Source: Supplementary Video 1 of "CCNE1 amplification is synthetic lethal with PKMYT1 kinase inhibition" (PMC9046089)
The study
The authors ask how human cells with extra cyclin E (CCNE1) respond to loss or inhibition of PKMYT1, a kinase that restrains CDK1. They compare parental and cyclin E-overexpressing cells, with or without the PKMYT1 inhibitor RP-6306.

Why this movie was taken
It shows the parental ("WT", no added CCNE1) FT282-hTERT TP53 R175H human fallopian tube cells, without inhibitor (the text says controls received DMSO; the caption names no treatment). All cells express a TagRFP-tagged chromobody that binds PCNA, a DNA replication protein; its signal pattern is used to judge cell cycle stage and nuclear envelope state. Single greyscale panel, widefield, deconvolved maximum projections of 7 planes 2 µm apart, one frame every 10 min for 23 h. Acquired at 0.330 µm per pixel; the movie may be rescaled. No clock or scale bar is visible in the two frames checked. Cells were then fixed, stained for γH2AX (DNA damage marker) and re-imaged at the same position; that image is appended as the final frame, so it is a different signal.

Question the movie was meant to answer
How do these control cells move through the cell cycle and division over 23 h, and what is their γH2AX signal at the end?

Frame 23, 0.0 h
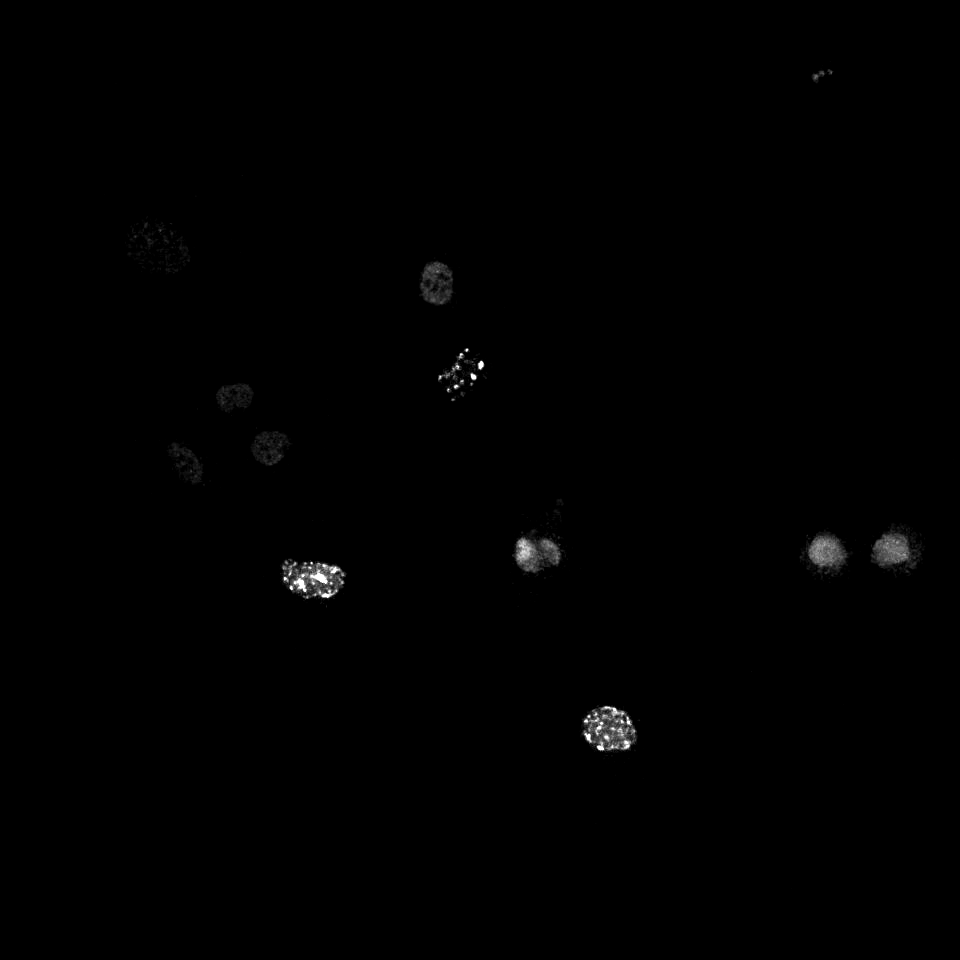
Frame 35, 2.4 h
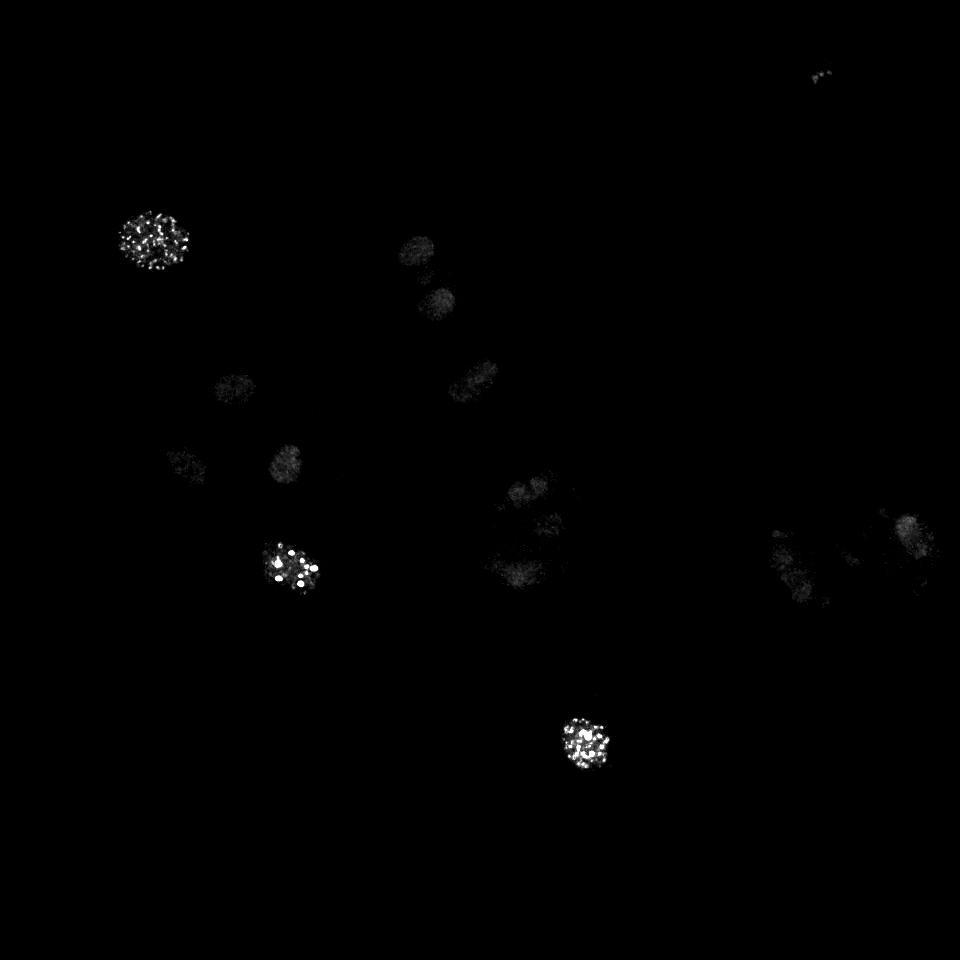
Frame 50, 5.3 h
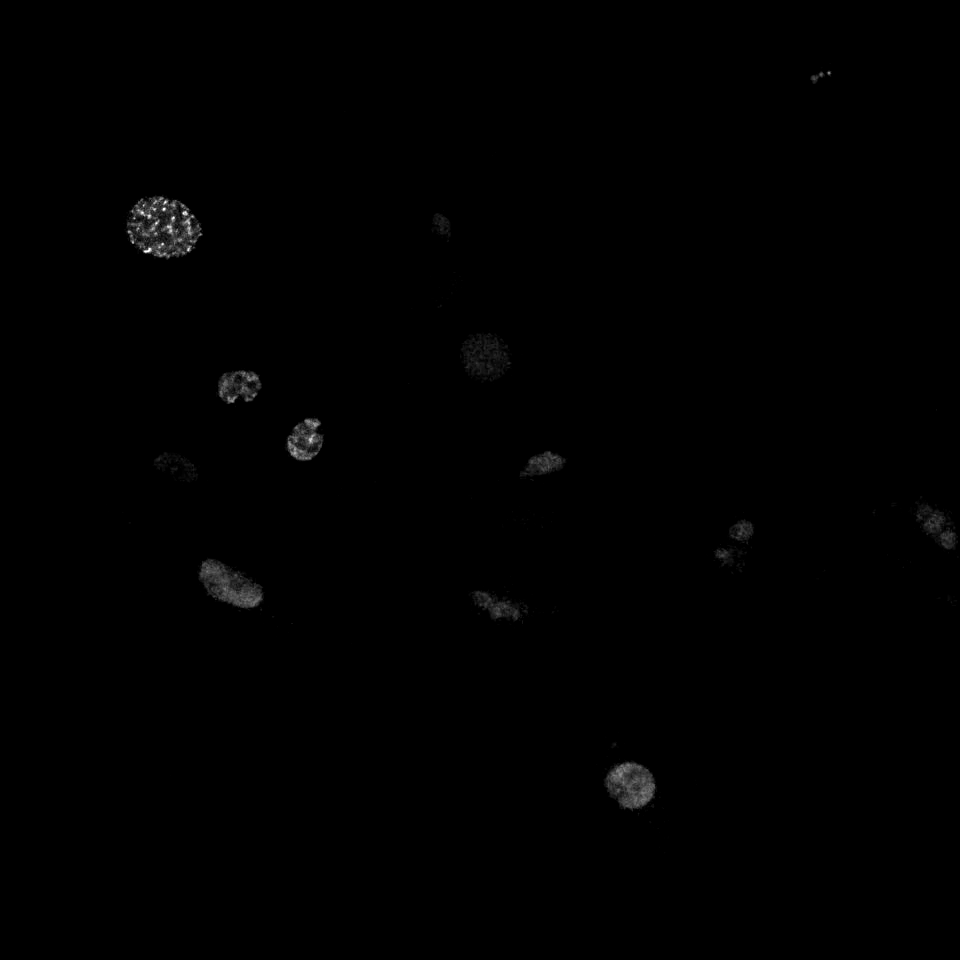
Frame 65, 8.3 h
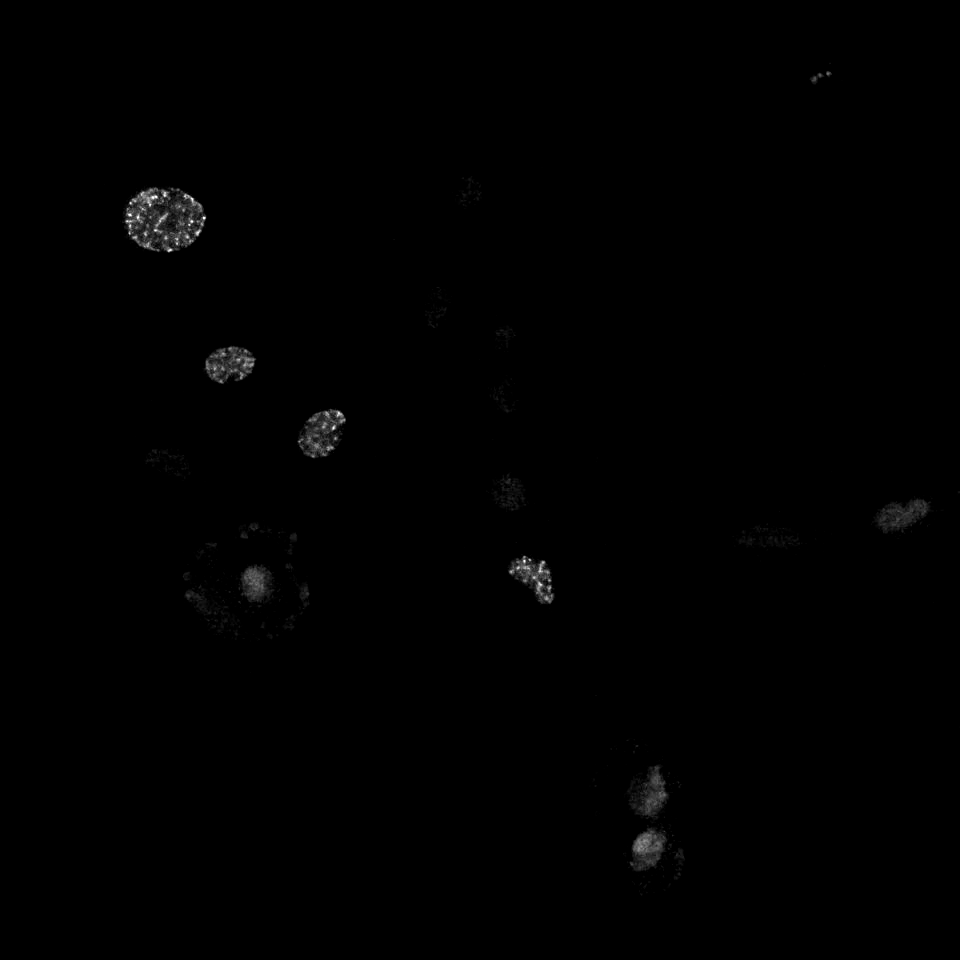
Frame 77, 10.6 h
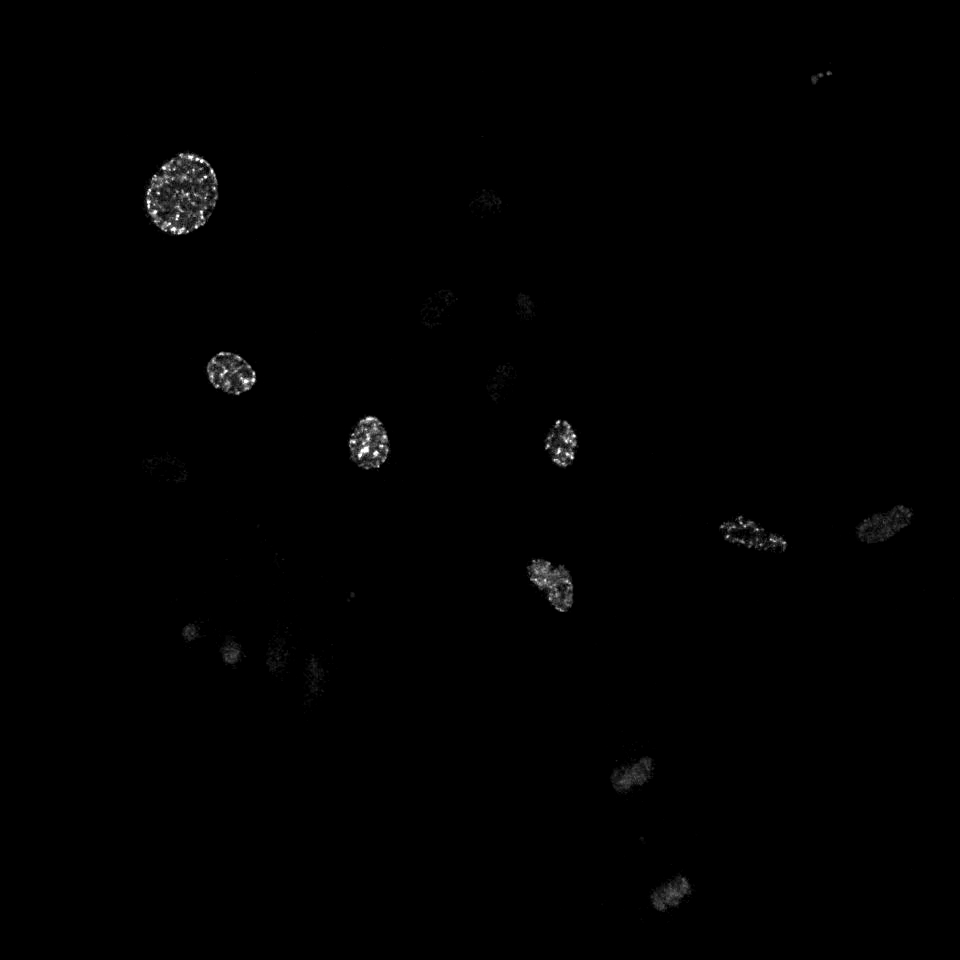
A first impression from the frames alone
G1 becomes shorter the later a cell is born, so S entries converge at about 12 to 14.5 h. Seen, in label hours: daughters of the division just before 0.0 h start S at about 10.2 and 11.0 h. Those born at about 2.4 h start at 12.0 and 14.5 h, those from the 5.3 h mitosis at 12.4 and 14.2 h, those from the 7.3 h mitosis at about 12.3 and 12.8 h, and those born at 7.7 h at about 13.2 to 13.4 h. G1 therefore falls from about 10 to 12 h to about 5 h, and one daughter born near 17.6 h starts at about 22.2 h. The pair born near 0.6 h (6.5 and 9.0 h) is the exception. Inference: a time-linked cue (recovery from plating, medium or vehicle addition, density) may release waiting G1 cells together. Alternatively, later mothers were larger or divided abnormally, which itself could shorten G1. The notes report G1 variability but not its order with birth time. Long G1s in late-born cells would be cut off by the end of the movie, but this does not affect the first six divisions.

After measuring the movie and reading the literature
Later-born control cells start S somewhat sooner
In six of six fully followed control divisions, G1 tended to be shorter the later the cells were born, but six is too few to be sure, and the paper's own chart of 39 control divisions shows only a weak trend of this kind with no shared moment of S entry.

Cells of one culture differ in how long they wait in G1 before copying DNA. The first reader saw that in this control film later-born daughters waited less, so that cells born hours apart began S phase together.

What tells against this comes first. With sisters counted once, the film offers six complete mothers, and the trend is not significant (rank correlation -0.77, exact P = 0.10). A seventh, half-finished mother leaves it undecided (-0.86 to -0.11). The only other testable parental film shows none (8 mothers, +0.12), although its births span just 4 h and it carries inhibitor. The reader's clock was also wrong: the film starts at frame 1, not frame 23.

What is seen: all 12 daughters of the first six mothers were followed into S phase. Births at about 3.3, 4.3, 5.8, 8.4, 9.8 and 10.2 h gave mean G1 of 9.3, 6.0, 9.2, 6.5, 4.5 and 4.8 h. The general order is real, with the second mother an exception.

The paper provides a larger sample. Extended Data Fig. 5h draws each cell against film time, and these six mothers match six of its rows. I read it by eye. All 39 control divisions give -0.32 (P = 0.054). The 33 born by 13 h, with no cut-off G1, give -0.44 (P = 0.011), or -0.37 (27 divisions, P = 0.06) without this film. Pooling 27 control and 26 inhibitor-treated parental divisions, again without this film, gives P = 0.022. Treated cells born by 10.5 h go the other way (16, +0.25), not significantly.

S entries are slightly more bunched than chance: SD 2.8 h against 3.5 h when G1 is shuffled among mothers (P = 0.006; P = 0.038 without this film). Yet births have SD 2.9 h, so there is no common starting moment. Treated parental mothers born within 4 h had G1 from 2.6 to 8.3 h.

My reading, about 65%: parental cells have a weak drift to shorter G1 during filming, and this field shows it in exaggerated form; one in five random sets of six plotted mothers would look as steep. Replicates could not be separated, so differences between them could mimic a drift. The cause, perhaps recovery from handling, is inference and untested. Mother size may add to the order here, but the measurement failed for one mother and the large first mother contradicts it. Cyclin E cells show no drift in 35 divisions, but the difference from parental cells is borderline.

Plotting cycle length against birth time is a routine drift check elsewhere (PMC7018508). What remains new is small and mainly technical: compare G1 between conditions for cells born at similar film times.

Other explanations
1) One cue releasing waiting G1 cells together: about 10%. Needs bunched S entry in WT fields. Seen: S-entry SD 2.8 h against birth SD 2.9 h in 33 divisions; Video 3 G1 of 2.6-8.3 h for births within 4 h; here B's daughters entered S at frames 56 and 69, before the older A daughters; 2 DMSO mothers born at about 14 h have a daughter still in G1 at the end. For it: convergence is tighter than chance. 
2) Chance or replicate differences only, no drift: about 25%. For: non-significant tests above. Against: pooled P = 0.022. 
3) Mother size or abnormal division: can add to the order in this field. E (1,440-1,740 px) and F (1,840-1,880 px) are large with short G1, C (906-1,041 px) smaller with long G1; A (1,163-1,795 px) is large with the longest mean G1. D's area and one F value are wrong objects, so 5 of 6 mothers were measured and no firm test is possible. 
4) Late detection of S in dim cells: C, D and A-left are dim, but S entry is abrupt over 1-3 frames in the 11 automatically timed daughters; too small to matter. 
5) End censoring: 0 of 12 daughters here; 0 of 66 in DMSO births by 13 h; 4 after. 
6) Long G2 passed on as long G1: 2 plotted mothers; works against the trend.

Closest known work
PMC7018508 (passages opened) is nearest: cycle length plotted against cell birth time as a drift check, with no trend, in neuroblastoma cells, with censoring handled. Same test; here G1 rather than whole cycle, fallopian tube cells, and a weak trend. 
PMC5876018 (passages opened): cells born with smaller nuclei have longer G1; the basis of the size rival, no film-time trend in the passages read. 
PMC6423720 (passages opened): sister phase durations correlate, hence mother as unit. 
PMC6299096 (passages opened): circadian model of lineage timing; not tested here. 
Left as new: only a weak G1 drift in parental FT282 cells, found in the paper's own chart. The eight literature searches showed no report of it.

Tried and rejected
Lineage re-tracking: the first six mothers' assignments hold (12 of 12 daughters). Treating 12 daughters as independent (P = 0.008) rejected, sisters are alike. Adding mother G: uninformative (rho -0.86 to -0.11). Brightness drift: fixed debris fell from 5,739 to 3,901-4,557 (about 20-30%), too gradual to set S entry. Mother-area test: failed for D and one F frame. Replicates could not be separated. CCNE1: 35 divisions digitised; the last few late rows, seen in a check, have G1 of about 1-2 h with one cut off, and were not added. I had first written that strong convergence is absent and births and S entries are equally spread; the permutation test shows a slight but significant convergence, so this was corrected.

